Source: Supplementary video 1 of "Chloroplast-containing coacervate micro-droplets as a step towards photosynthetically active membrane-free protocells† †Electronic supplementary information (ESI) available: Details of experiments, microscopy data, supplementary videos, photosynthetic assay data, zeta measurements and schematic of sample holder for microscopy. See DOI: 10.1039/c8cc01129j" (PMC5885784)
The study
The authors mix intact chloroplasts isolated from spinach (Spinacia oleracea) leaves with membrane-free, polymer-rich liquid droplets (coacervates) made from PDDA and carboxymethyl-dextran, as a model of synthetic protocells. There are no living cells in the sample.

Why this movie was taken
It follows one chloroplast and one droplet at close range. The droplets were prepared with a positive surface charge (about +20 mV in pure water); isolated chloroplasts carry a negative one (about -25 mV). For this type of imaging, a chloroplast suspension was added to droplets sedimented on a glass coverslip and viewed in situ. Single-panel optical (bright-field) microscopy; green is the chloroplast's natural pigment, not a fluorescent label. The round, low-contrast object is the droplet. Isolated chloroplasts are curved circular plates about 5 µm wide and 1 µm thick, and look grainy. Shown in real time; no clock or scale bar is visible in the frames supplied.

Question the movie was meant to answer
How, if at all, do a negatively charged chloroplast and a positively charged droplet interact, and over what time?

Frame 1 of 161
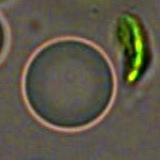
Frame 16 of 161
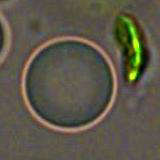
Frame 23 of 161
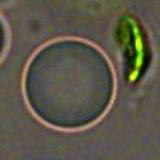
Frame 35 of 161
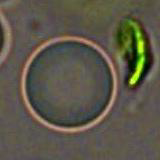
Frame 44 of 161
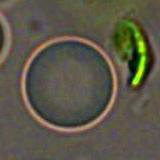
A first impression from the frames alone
A stationary small round body sat behind the chloroplast before capture and may have held it back. Seen: at frame 120 the departing chloroplast uncovers a dark-centred round body with a pale halo. It then stays in place to frame 161 and does not fuse with the large droplet. Before capture, the organelle's dark outer flank has an angular bulge at the same place. The bulge stays there while the pigmented band moves toward the droplet, so it stands out further from the band by frames 97-116. A pale rim borders it in several images. This fits a fixed object being gradually exposed. Inference: if the body is a small positive droplet stuck to the glass, the envelope could already have been adhering to it. The wandering near one spot, the turning and the delay before capture would then be a tug-of-war between two wetting sites, not free Brownian motion. A passive obstacle, or simple overlap at another depth, would look the same.

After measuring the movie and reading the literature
Small droplet behind chloroplast is probably a bystander
In one filmed capture, a chloroplast jumping onto a large droplet uncovers a small round body that then stays in place, but nothing measured shows that the body had been holding the chloroplast back.

What cannot be tested comes first: this single bright-field movie gives neither depth nor composition, so contact between the chloroplast and the small body behind it is unknown.

A chloroplast drifts beside a large positive droplet, then snaps onto it. The snap uncovers a small round body. The body is real: it appears at frame 120, its dark disc is about 24 px wide, and it then stays within about 0.3 px, comparable to stage drift. It resembles the small droplets in both other movies and in Figs S8 and S10. The Methods settle droplets on the coverslip first. A coacervate droplet on glass is therefore likely, but inferred.

The claimed stationary bulge is only partly there. The gap between pigment band and bulge grows from about 13 to 16 px before capture, as reported. But the bulge is not fixed: its apex moves over 5 px in x and follows the band (r = 0.88, slope 0.67, 37 images). Most of the margin is the chloroplast's own dark edge. A moving chloroplast overlaid on a fixed body predicts slope 0.50 and a growing gap; no body, or a carried one, predicts slope 1 and a constant gap. Against this reading, the carried model has the lower raw error, and direct matching of the body before capture fails. A fixed body is favoured, not proved.

Holding back is not supported. The chloroplast's displacement keeps growing and it slides and turns past the body, unlike the captured chloroplast, which barely moves. Yet part of that growth is steady drift: after detrending, the rise stops, so weak confinement is not excluded. No neck or displaced body is seen at release, though a recoil between frames 116 and 120 would be missed. Waiting near a droplet is not diagnostic: it occurs in 2 of 2 other movies, including beside a negative droplet, although small bodies are present there too.

The paper shows the same body in Fig. 2m,n without comment and attributes wetting rate to matching surface geometry. One membrane bridging several droplets is known for vesicles (PMC10203268). My verdict is a bystander seen in projection, about 75% likely, from 1 of 1 event, and of low interest. A labelled-coacervate z-stack, with dwell times with and without a second droplet, would settle it.

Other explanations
1. Adhesive tether or tug-of-war, about 8%. For: overlap in projection until the jump; positive droplets wet chloroplasts; after removing a straight-line drift the MSD stops rising steadily (11.4, 4.7, 13.6 px² at lags 8, 16, 24), although detrending itself forces this on 37 images. Against: raw MSD rises to the longest lag (2.8, 4.5, 7.5, 17, 30, 66 px²), far from the captured chloroplast, a held positive control (0.6-1.2 px² at lags 1-8); the tip slides about 9 px past the body and the axis turns about 16 degrees; no neck is seen and no shift of the body above 0.3 px at frame 120, though a recoil finished between frames 116 and 120 would be missed.
2. Passive obstacle, about 10%. For: proximity in projection. Against: nothing shows contact; depth unknown; no body-free comparison.
3. Body carried on the chloroplast and left at capture, about 5%. For: lower raw RMS. Against: slope below 1, growing gap, immobility from frame 120.
4. Bulge wholly the chloroplast's flank, body arriving or hidden elsewhere, about 2%. For: flank supplies 10-11 of about 13 px. Against: growing gap.

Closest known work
PMC5885784 (opened in full): the same event, body visible in Fig. 2m,n, not discussed. PMC10203268 (opened, passages): nearest idea, a vesicle membrane bridging several condensate droplets; vesicles, not a chloroplast leaving one droplet for another. PMC9354246 (opened, passages): charge tunes coacervate-liposome contact from nonwetting to engulfment; no two-droplet competition in the passages read. PMC9097475 (listing only, not opened): coacervate capture of guest protocells. None of 6 searches listed a paper on a small droplet delaying chloroplast capture. What is left as new is only an unremarked bystander in a published figure.

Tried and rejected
Contour retreat of 1.3-2.1 px inside the later body's edge at frames 14, 16 and 20 looked like proof of absence; rejected because the fixed-body model also pulls the edge inward through the halo. A fixed imprint on the green band: the dim notch moves from about row 54 to 58, so it is not field-fixed, which gives no support for a body overlying it. Free-radius fits gave 15-25 px, unlike the body's 12, so the bulge is not an isolated circle. 'No MSD plateau' as a refutation of tethering: weakened, because linear detrending removes the steady rise. Quantitative MSD comparison with the negative-droplet movie: not used, since image interval and scale differ. Unstable trackers and the post-capture large-droplet fit were discarded.

